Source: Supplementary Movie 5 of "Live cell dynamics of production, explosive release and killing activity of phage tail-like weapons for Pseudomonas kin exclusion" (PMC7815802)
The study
The authors use live-cell imaging to study R-tailocins, phage tail-like particles encoded in the genomes of plant-associated Pseudomonas bacteria, and ask what part they play in competition between closely related strains.

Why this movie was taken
It places two Pseudomonas protegens strains together on an agarose patch. CHA0 carries tagged tailocin sheath proteins: tailocin #1 with mScarlet-I (magenta) and tailocin #2 with sfGFP (green). CHA0 was treated with mitomycin C for 30 min to induce tailocin production, then washed before mixing so that Pf-5 was not exposed to the drug. The competitor Pf-5 is tagged with mTurquoise2 (blue); CHA0 cells lack the blue tag. Panels, left to right: bright field with the colours overlaid, magenta, green, blue. Epifluorescence, one image every 5 min; the printed clock runs from 90 to 445 min, probably time post induction. Scale bar 5 µm. White arrows, if present, were added by the authors.

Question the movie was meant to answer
Where and when do the tagged tailocins appear, and what happens to the CHA0 cells and to the neighbouring Pf-5 cells over time?

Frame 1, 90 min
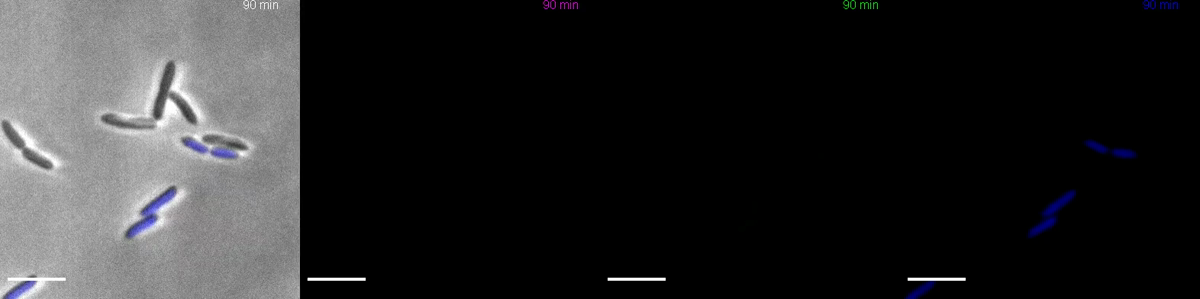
Two closely related Pseudomonas protegens strains share this patch, and CHA0 has been primed to make weapons that it can probably deliver only by dying. R-tailocins resemble headless contractile phage tails: a sheath surrounds a rigid tube, and tail fibres recognise surface sugars, usually LPS, on susceptible strains. In related systems, DNA damage from a drug such as mitomycin C activates RecA and the SOS response, which relieves repression of the tailocin genes. Particles assemble in the cytoplasm, and phage-type holin and endolysin burst the producer. A released particle that binds a target contracts, drives its tube through the envelope and collapses the membrane potential. The experiment asks whether CHA0 makes both tailocins in the same cell, when it releases them, and whether Pf-5 neighbours suffer.

At 90 min, neither tagged sheath rises above background, so CHA0 has not yet accumulated detectable tailocin; transcription may have begun, but sheath synthesis and fluorophore maturation take time. The six or so CHA0 rods, lacking mTurquoise2, are intact and phase-dark. Pf-5 cells retain evenly distributed cytoplasmic mTurquoise2, indicating intact envelopes, and their end-to-end pairing suggests recent or ongoing division. One Pf-5 pair lies directly against a CHA0 cell, well within reach of anything it releases.

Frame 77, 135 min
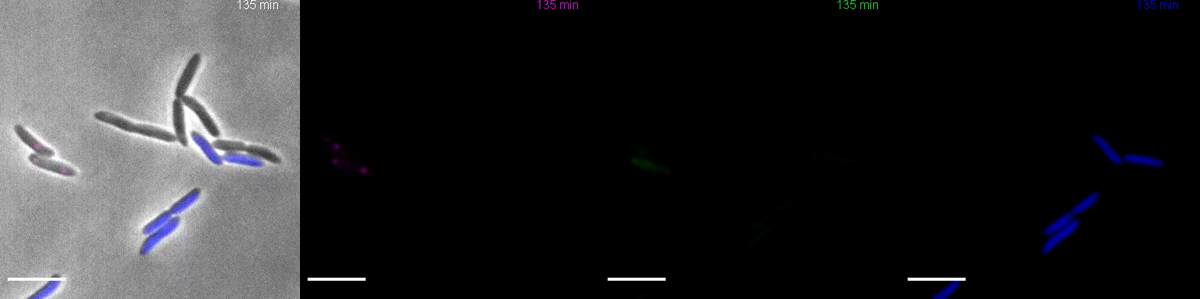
The isolated CHA0 pair has now begun building tailocins. A faint signal appears at about 125 min and is clear by 135. In the lower cell, tailocin #1 sheath forms mScarlet-I foci near both poles while tailocin #2 sheath, tagged with sfGFP, is mostly diffuse, so one cell can make both. The sister shows one mScarlet-I focus and little sfGFP. Foci probably mark clustered assembled particles; diffuse sfGFP could be unassembled sheath or dispersed particles. Both sisters turned paler before the signal became clear, perhaps losing cytoplasmic density, but their outlines persist and neither has burst.

The other CHA0 cells stay dark in both sheath channels, elongating and constricting, with one rod apparently dividing. Induction is therefore uneven, probably reflecting differing DNA damage or repair. Pf-5 also grows, completes a division and gains mTurquoise2, so it shows no harm yet; its trace in the sfGFP channel is probably bleed-through, not tailocin.

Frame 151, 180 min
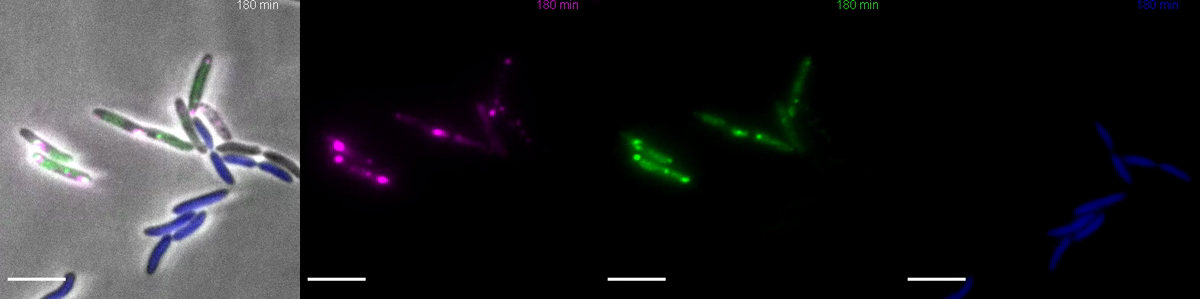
Tailocin production has spread through much of CHA0, with each cell starting on its own schedule. The isolated sisters accumulate both sheaths: mScarlet-I clusters intensify, and in the lower sister sfGFP, first diffuse around mid-cell, also condenses into foci, one of them at a pole. This probably reflects finished particles being pushed out of the DNA-filled middle, though overlap at this resolution cannot show joint assembly. Both sisters keep whole outlines, so their earlier pallor was not progressive lysis.

In the larger CHA0 group, the long rod gains an mScarlet-I focus by 150 min, then sfGFP, and two neighbours follow. A third blanches by 150 min and keeps a pale outline dotted with small foci, probably a leaking or lysed cell, although particle release is not visible. Another CHA0 pair remains sheath-dark.

Pf-5 keeps growing and dividing, even beside the pale cell, and its combined cell length doubles roughly every hour. Its mTurquoise2 falls abruptly in all cells between 140 and 145 min, just as focus shifts, and slips again at 175, so the drop is an imaging step and not damage or dilution.

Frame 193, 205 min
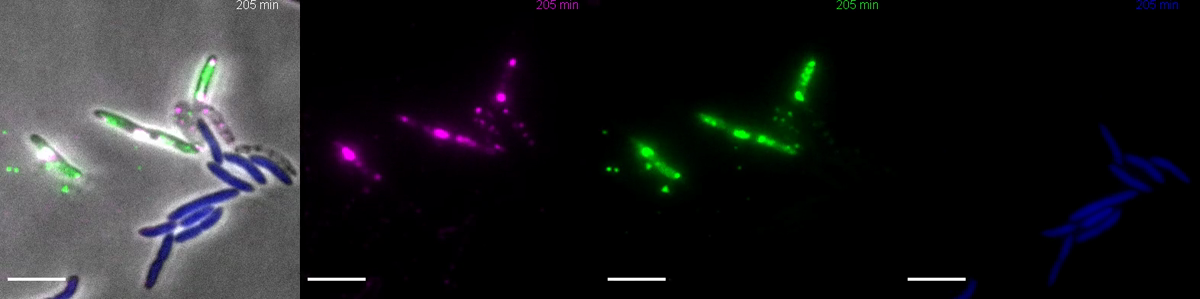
Tailocin release has now gone from inferred to visible, and released tailocin #1 is already decorating Pf-5. Until 195 min the isolated sisters keep concentrating both sheaths. At 200 min the lower sister shortens and widens, as expected if endolysin has weakened its wall; in P. aeruginosa, pyocin endolysin makes rods round up before they explode (PMC4834629). By 205 min it is gone, leaving bright sfGFP clumps within a few micrometres and faint mScarlet-I specks much farther out. Its touching neighbour stays intact, so lysis follows each cell's own timer.

The Pf-5 cell at the lower edge, about 8 µm from the burst, is now outlined by mScarlet-I along both sides and round its pole, and the near tip of the lower Pf-5 group is also lined. Neither cell had any such signal at 200 min, so particles probably flew there within one interval and bound surface sugars. In other work, Pf-5 O-antigens are the receptor for tailocin #1 (PMC9213528). Contraction is not resolved.

In the larger group, a short CHA0 rod carrying both sheaths pales by 200 min and keeps its contents as foci in a ghost, a gentler collapse. The formerly sheath-dark pair also pales from about 190 min, with only very faint sfGFP spots, so lysis need not follow bright accumulation. Pf-5 is still elongating.

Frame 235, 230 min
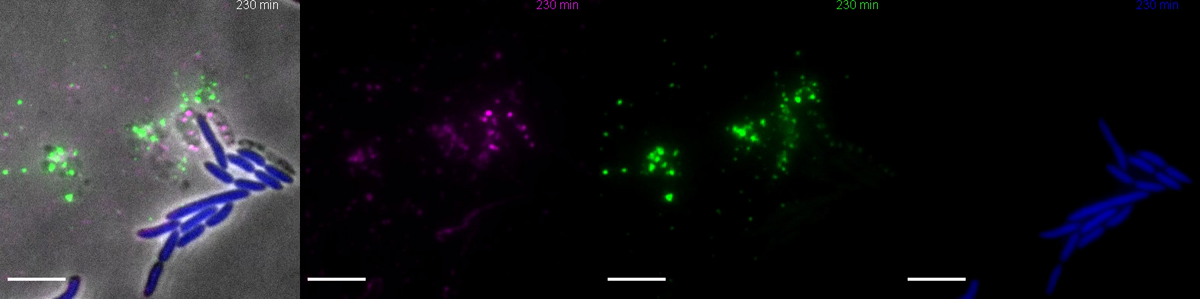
The remaining heavily loaded CHA0 cells now lyse explosively, and Pf-5 stops growing almost at once. The surviving sister and the long rod are both intact at 215 min and gone by 220; the upright cell follows between 225 and 230. Each goes from intact rod to debris within one 5-min interval, as expected when endolysin abruptly opens a wall under turgor, unlike the earlier cells that paled into ghosts.

By 220 min mScarlet-I forms a continuous line along the leading cell of the lower Pf-5 group and onto the long Pf-5 rod beside it, mainly on the side facing the bursts, while the outline on the edge cell persists. Such linear cover fits many tailocin #1 particles attached to the envelope. Tailocin #2 scatters too, but most sfGFP stays in bright clumps and no comparable sfGFP line decorates Pf-5. That fits other work: Pf-5 carries tailocin #2 itself and resists it, but lacks tailocin #1 and is sensitive to it (PMC9213528).

Pf-5's combined length was still rising about 4% per 5 min up to 220 min, then rises less than 1%. Several cells finish dividing without lengthening, probably completing septa already under way. All keep their mTurquoise2 and outlines, so none has lysed; lost membrane potential would stop growth without necessarily showing otherwise.

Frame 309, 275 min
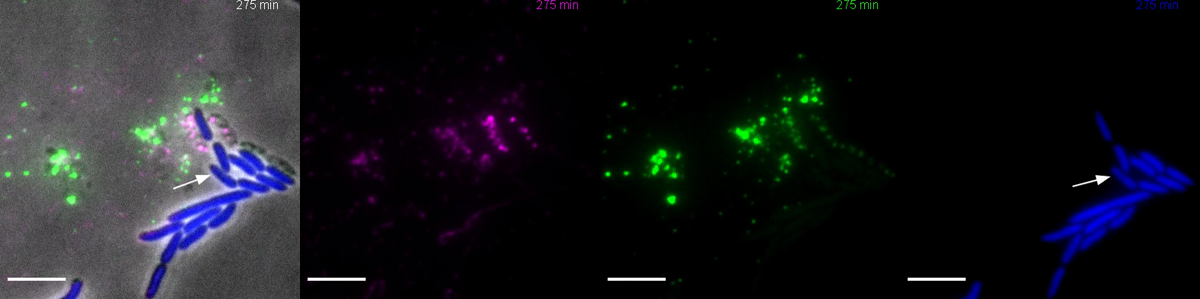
Pf-5 stays arrested, probably because tailocin #1 has hit it. Its combined length rises only about 5% in these 45 min, whereas before the bursts it doubled in roughly an hour. The upper rod still separates into two by about 250 min while extending little, perhaps completing a septum already under way. Stalled growth with intact outlines fits tailocin-induced depolarisation, which would cut energy supply before any lysis. Running out of nutrients is less likely: in the companion movie where induced CHA0 lacks tailocin #1, Pf-5 covers twice the area between 210 and 294 min, although CHA0 lysis there is sparser. mScarlet-I persists along Pf-5 surfaces, with faint additional lines.

mTurquoise2 brightens across the Pf-5 group, as expected if protein still accumulates or matures without dilution by growth. However, sfGFP in the debris of dead CHA0 brightens over the same period, so a drift in imaging probably contributes. The arrowed cell lags, appearing slightly slimmer and dimmer than its neighbours by 275 min, perhaps the first leakage, but it is not lysed.

CHA0 ghosts retain particles: mScarlet-I foci strengthen, and the row of sfGFP spots along the pale pair grows clearer, so that pair did make some tailocin #2.

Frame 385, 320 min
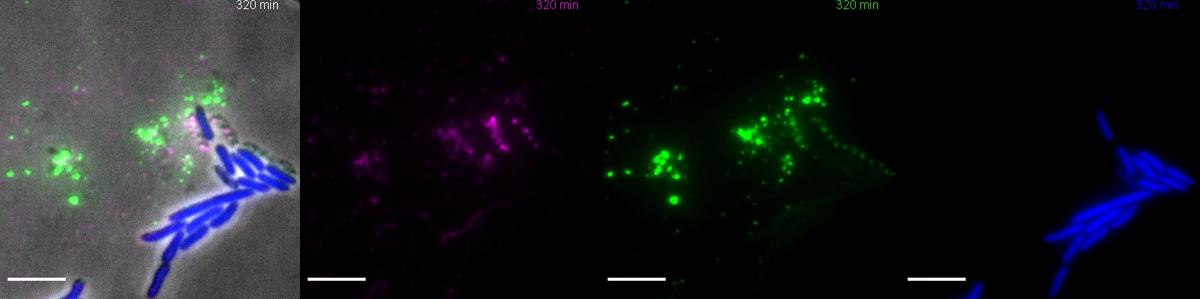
The first Pf-5 cell has now lost its envelope integrity, as expected if tailocin damage has progressed to lysis. The arrowed cell, already dim at 275 min, loses most of its mTurquoise2 between 280 and 285, then holds a faint residue. It does not vanish: a dark, rod-shaped body remains in bright field, paling slowly by 320. The soluble protein therefore escaped through an opened envelope while the wall still held its shape, unlike the CHA0 bursts, which destroy the rod. The delay, about an hour after the nearby lysis, fits depolarisation first and envelope failure later. Still, no bright sheath focus marks this cell, and spontaneous lysis or an element encoded by Pf-5 itself could explain a single death.

The other Pf-5 cells keep their mTurquoise2 but barely elongate or move, even into the space beside it, so growth arrest extends well beyond the lysed cell. Even the rod touching CHA0 debris persists, so proximity alone does not set death time. mScarlet-I still lines some Pf-5 surfaces.

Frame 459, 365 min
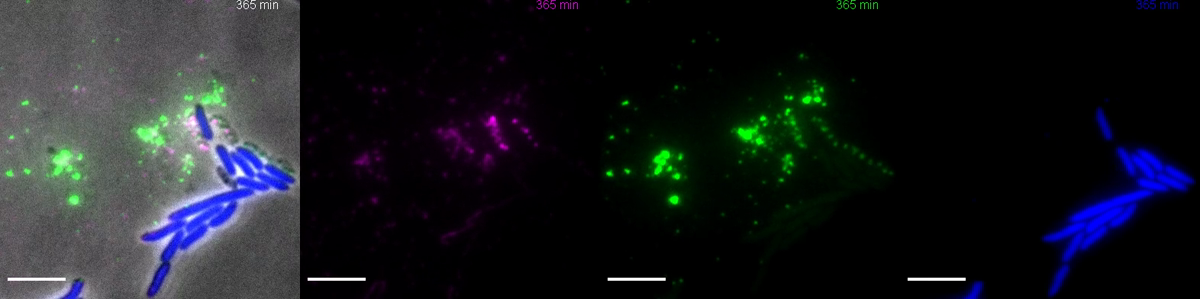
Pf-5 remains arrested, and only the already lysed cell progresses further. The arrowed cell, wedged between the upper Pf-5 group and the long rod, holds its faint trace of mTurquoise2 until 360 min and loses it by 365, when its dark body also shrinks and turns patchy. A ghost that had kept its shape for over an hour has probably collapsed and let the last cytoplasm go. It stays in place throughout, so this is the second stage of one death, not a second victim.

The other Pf-5 cells keep their mTurquoise2, lengths and positions, so they retain their cytoplasm without visibly growing. That fits depolarised cells whose walls still hold. The Pf-5 cells farther away at the lower edge are equally static, but the outermost of them carries an mScarlet-I outline, so distance did not spare it from tailocin #1.

CHA0 releases nothing new. Its sheath debris stays put, and the slight fading of mScarlet-I on Pf-5 surfaces probably reflects bleaching, although particle detachment is possible.

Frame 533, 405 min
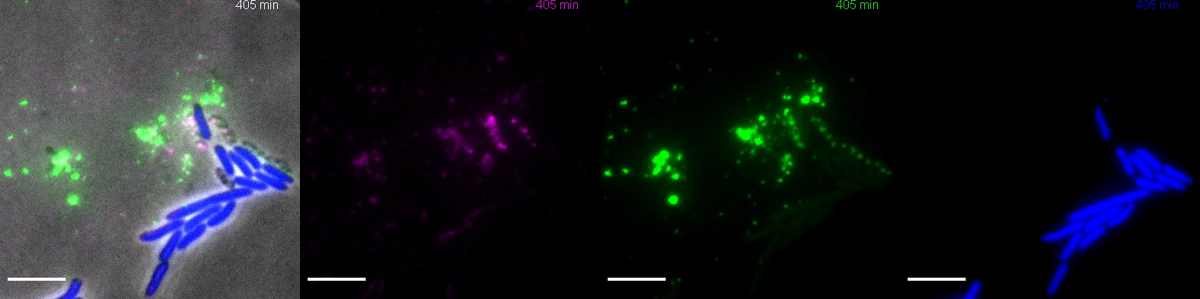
Nothing visibly changes over these 40 min: no further Pf-5 cell lyses, and none measurably elongates, divides or shifts, although an interval this long was enough for clear growth early in the movie. The surviving rods hold bright mTurquoise2 and sharp outlines, so their envelopes still retain cytoplasmic protein. The signal even creeps up in the less bright cells, but sfGFP in dead CHA0 debris has also kept brightening, so this cannot be read as synthesis. Retention does not show they are alive either, because a depolarised cell can keep its proteins. Without a membrane-potential dye or regrowth, dead-but-intact and merely arrested cells look the same here.

The absence of a second wave of lysis fits how tailocins work: unlike phage, they carry no genome and cannot multiply in their victims, so the dose was fixed when the CHA0 cells burst. CHA0's sheath foci stay in place, including the row of sfGFP spots along the former pale pair, so these particles are probably trapped in or stuck to wall remnants. A faint mScarlet-I line also persists along the lower Pf-5 group, which favours stable attachment over detachment.

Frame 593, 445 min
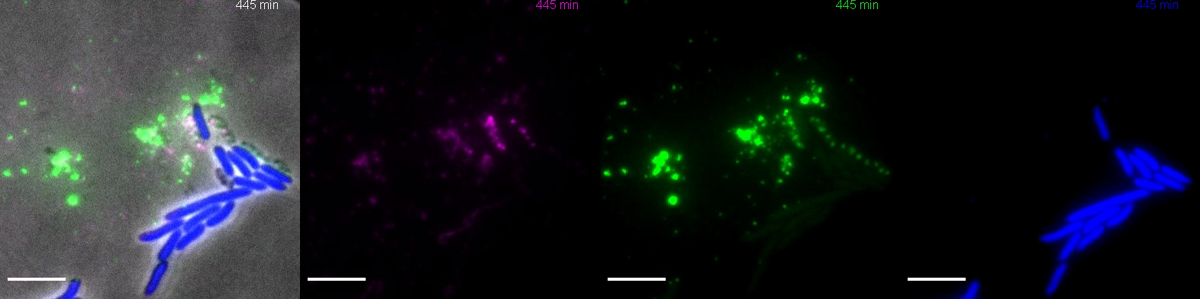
The system ends the movie at a standstill. From 405 to 445 min no surviving Pf-5 cell visibly elongates, divides, leaks mTurquoise2 or lyses, so the arrest that began with the CHA0 bursts at about 220 min has lasted more than three and a half hours without recovery. Lasting arrest fits irreversible depolarisation. Starvation alone is a poor explanation, because in the companion movie where induced CHA0 lacks tailocin #1, Pf-5 goes on growing long past this arrest time; the same tagged CHA0 without tailocins would be the stricter test.

CHA0's sheath foci keep their places among its cell remnants, and the faint mScarlet-I line remains on the lower Pf-5 group, so released particles are stably held, though their contraction state is unknown.

No intact CHA0 cell remains here, while most Pf-5 rods still stand, with visible lysis limited to the one arrowed cell. Mitomycin C forced this collective sacrifice; in an untreated population, probably only a minority of cells would induce and die, leaving their resistant kin to benefit.

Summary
Mitomycin C probably drives CHA0 through its SOS response into making R-tailocins, contractile particles it releases only by lysing. At 90 min no sheath signal is detectable. From about 125 min the isolated CHA0 sisters accumulate both sheaths, and other cells follow on their own schedules, so by 180 min single cells carry tailocin #1 and #2 together. Several CHA0 cells pale into ghosts between about 150 and 200 min, while heavily loaded cells burst within one 5-min interval between 200 and 230 min, scattering sheath foci. Right after the first burst, at 205 min, mScarlet-I outlines a Pf-5 cell about 8 µm away, and by 220 it lines further Pf-5 surfaces. Pf-5 doubles its length about hourly until 220 min, then almost stops, finishing only divisions already under way by about 250 min. The arrowed Pf-5 cell loses most mTurquoise2 between 280 and 285 min and its last trace by 365. The remaining Pf-5 cells stay intact but static to 445 min.

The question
The movie answers the CHA0 half clearly. Both tailocins appear inside the same CHA0 cells from about 125 min, concentrate into foci (135 to 195 min), and are released by lysis (200 to 230 min), after which no intact CHA0 cell remains. For Pf-5, tailocin #1 on its surface (from 205 min), growth arrest coinciding with the main bursts (220 min) and lysis of the arrowed cell (280 to 285 min) support tailocin killing. Companion movies strengthen this: beside induced CHA0 lacking tailocin #1, Pf-5 keeps growing, and beside CHA0 lacking tailocin #2 and the two prophages, most Pf-5 lyse. Here only one cell lyses and contraction is unresolved, so the death of the intact, arrested cells remains unproven.

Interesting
First, CHA0 cells die in two ways: some fade into ghosts that keep their foci, others burst and scatter them. Lysis timing or wall damage may differ between cells, and this could determine the dose neighbours receive. I am confident of the difference, not the cause; holin and endolysin mutants, imaged every few seconds, would test it.

Second, only tailocin #1 visibly coats Pf-5, within 5 min of the first burst, while tailocin #2 stays mostly in clumps. Other work explains the specificity: Pf-5 O-antigens bind tailocin #1, whereas Pf-5 carries tailocin #2 and resists it (PMC9213528). Confidence in the binding is high, but moderate for the clumping, which the tags could cause; swapping fluorophores would help.

Third, Pf-5 stops growing far more widely than it lyses, and lyses far less than beside untagged CHA0 making tailocin #1. Lysis may undercount killing, or the tagged sheath or dose may be less damaging. Confidence is moderate; a membrane-potential dye, regrowth in fresh medium and a dose series would distinguish these.

